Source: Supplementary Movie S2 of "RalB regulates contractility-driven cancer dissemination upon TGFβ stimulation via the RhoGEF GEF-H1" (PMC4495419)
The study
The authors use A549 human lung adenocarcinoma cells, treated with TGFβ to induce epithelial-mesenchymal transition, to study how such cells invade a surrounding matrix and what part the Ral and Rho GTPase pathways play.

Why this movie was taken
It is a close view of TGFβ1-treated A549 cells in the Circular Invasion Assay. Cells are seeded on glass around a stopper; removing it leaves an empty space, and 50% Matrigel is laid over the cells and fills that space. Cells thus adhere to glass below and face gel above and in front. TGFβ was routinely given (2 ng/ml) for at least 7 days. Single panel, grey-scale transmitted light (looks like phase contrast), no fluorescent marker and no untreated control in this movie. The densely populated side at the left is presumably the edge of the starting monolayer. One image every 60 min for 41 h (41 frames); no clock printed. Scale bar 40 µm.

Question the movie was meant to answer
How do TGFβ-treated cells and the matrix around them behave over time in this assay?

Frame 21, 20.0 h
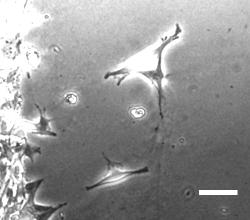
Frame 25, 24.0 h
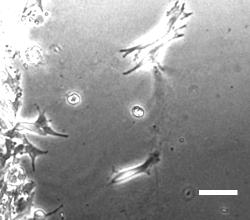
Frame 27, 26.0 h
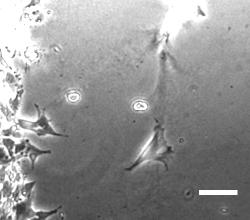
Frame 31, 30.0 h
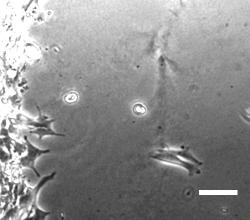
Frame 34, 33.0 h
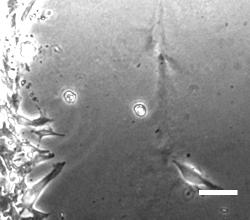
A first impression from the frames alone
Lone cell follows the streaks only while the pair pulls on the gel, then turns away as the gel recoils. Seen: the lone cell, which had approached the streaks obliquely from the monolayer, turns along them at about 22-24 h and advances to 26 h. The strongest gel pull by the pair is between 25 and 26 h. The gel recoils between 26 and 28 h; the lone cell's track-directed arm withdraws by 27 h and it repolarises sideways, although the streaks are still visible. Inference: the cell may respond to live matrix tension or tension-stiffened gel, not to the track as a static groove or deposit. That would be mechanical signalling between cells tens of micrometres apart. Established: many mesenchymal cells respond to stiffness and strain. This is one event, and a sideways arm had already appeared at 25 h, so coincidence is quite possible.

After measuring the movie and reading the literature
Cell crosses an old track, then leaves
In the one encounter filmed, a cancer cell turned briefly along a scar that two other cells had left in the gel, mostly before they gave their big tug and with side arms out before the gel sprang back, so the movie does not show that the tug steered it.

What could not be tested comes first. Steering by live tension needs many encounters, tracks met without a pulling cell, and removal of the pull. This movie holds one encounter, and the other three files gave none that could be scored; two of their panels are one recording. The only available test is the order of events.

The pieces are largely real. Glass debris stays within about 0.4 px. Gel in the streak moves about 5 µm toward the pair between 25 and 26 h and returns by 28 h. The movement is largest beside the pair and fades to 1-2.5 µm near the lone cell's arm. The lone cell, slow until 23 h, touches the streak at 23 h, turns from 16 to 55 degrees by 26 h, and lies across it by 28 h.

The order does not favour the proposal. About 25 of the 36 µm of advance came between 23 and 25 h, when two gel patches moved 1 µm or less. Side arms were out at 24-25 h, before recoil. The last hour of advance coincides with the pull, and part of it, like part of the 8 µm withdrawal, may be the arm riding on gel that moved and returned by 2-6 µm.

Some measurements go the other way. A debris dot on the streak was tugged about 7 µm toward the pair by 22 h and came back as the turn began. A mid-streak patch shifted 2-3 µm by 22 h and stayed there, although the pair's trailing arm overlaps it. Gel below the lone cell rose and fell about 3 µm, so that cell was probably pulling as well. Sustained tension before the turn is therefore not excluded.

My reading, about 65%, is weak guidance by the scar, then ordinary crossing. Seen: contact, bend, crossing, pull, recoil. Untested: the cause of the bend, and whether the scar is groove, dense gel or deposit. Coincidence is the next candidate (20%), then live tension (10%).

The paper reports dark tracks and matrix pulling, but not this encounter in the text, Figures 1-2 and supplement passages read; Figures 3-7 were not viewed. The nearest opened paper shows macrophages following dynamic, not static, deformation in collagen; endothelial signalling through matrix and pulsed pull-release with microtracks are also described. One mistimed event adds little.

A useful test is beads with frames every few minutes, scoring many encounters with and without a pulling cell and subtracting gel motion from arm motion.

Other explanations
1. Live tension steers the lone cell (first reader). About 10%. For: steepest axis at 26 h with the pull, loss at 27 h with relaxation; earlier dot tug at 20-22 h; gel shifted 2-3 px by 22 h without returning, so sustained tension is possible. Against: 25 of 36 px of advance before the main pull; pull fades to 0.9-2.5 px near the arm by the profile; side arms before recoil; n=1.
2. Coincidence: the cell was turning anyway. About 20%. For: frequent arm turnover; net travel right across the streak; a single contact. Against: the bend occurs at the streak.
3. The lone cell's own pull and release dominates its arm's motion. About 4%. For: gel below it rose and fell 3 px; dot and low patch beyond the tip moved as much as or more than the profile predicts. Against: displacement is greatest beside the pair (10.4 px), and gel ahead of the arm moved away from the cell. A contribution by the lone cell is likely; being the main source is not.
4. Drift or focus artefact. Under 1%.

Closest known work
Nearest opened: PMC6478854 (passages): macrophages migrate toward contracting fibroblasts or microneedles in collagen; dynamic displacement is needed, static stiffness or alignment is insufficient. Same: the proposed idea of live deformation against static track. Differs: controlled, many cells, collagen, macrophages. Left as new: only whether A549 cells do it, which 1 encounter does not show.
PMC10797481 (passages opened): endothelial cells extend toward each other through matrix displacement; other cells and matrix, with perturbations.
PMC4499882 (passages opened): cohorts pull and release collagen in pulses and leave microtracks conducive to further migration; 3D collagen, collective.
Abstract only: PMC10431708 (fibroblast-deposited tracks steer cancer cells), PMC11118126 (distant mechanical communication on Matrigel/collagen), PMC6396918 (keratocyte pairs turn on compliant gel).

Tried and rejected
Drift and repeated frames checked. PIV at left (x 70-125, y 120-190) tracks moving out-of-focus rings and was discarded, as was PIV over cells. The dot right of the lone cell was lost once arms reached it. The automatic dot tracker gave 127 at frame 27 because it jumped to the arm; peak listing gives 121. The template version of the small left dot was unstable, so its centroid track was used. The low-streak patch is reported but not used as the gel value because the arm enters it. Shape masks fail after about 31 h.

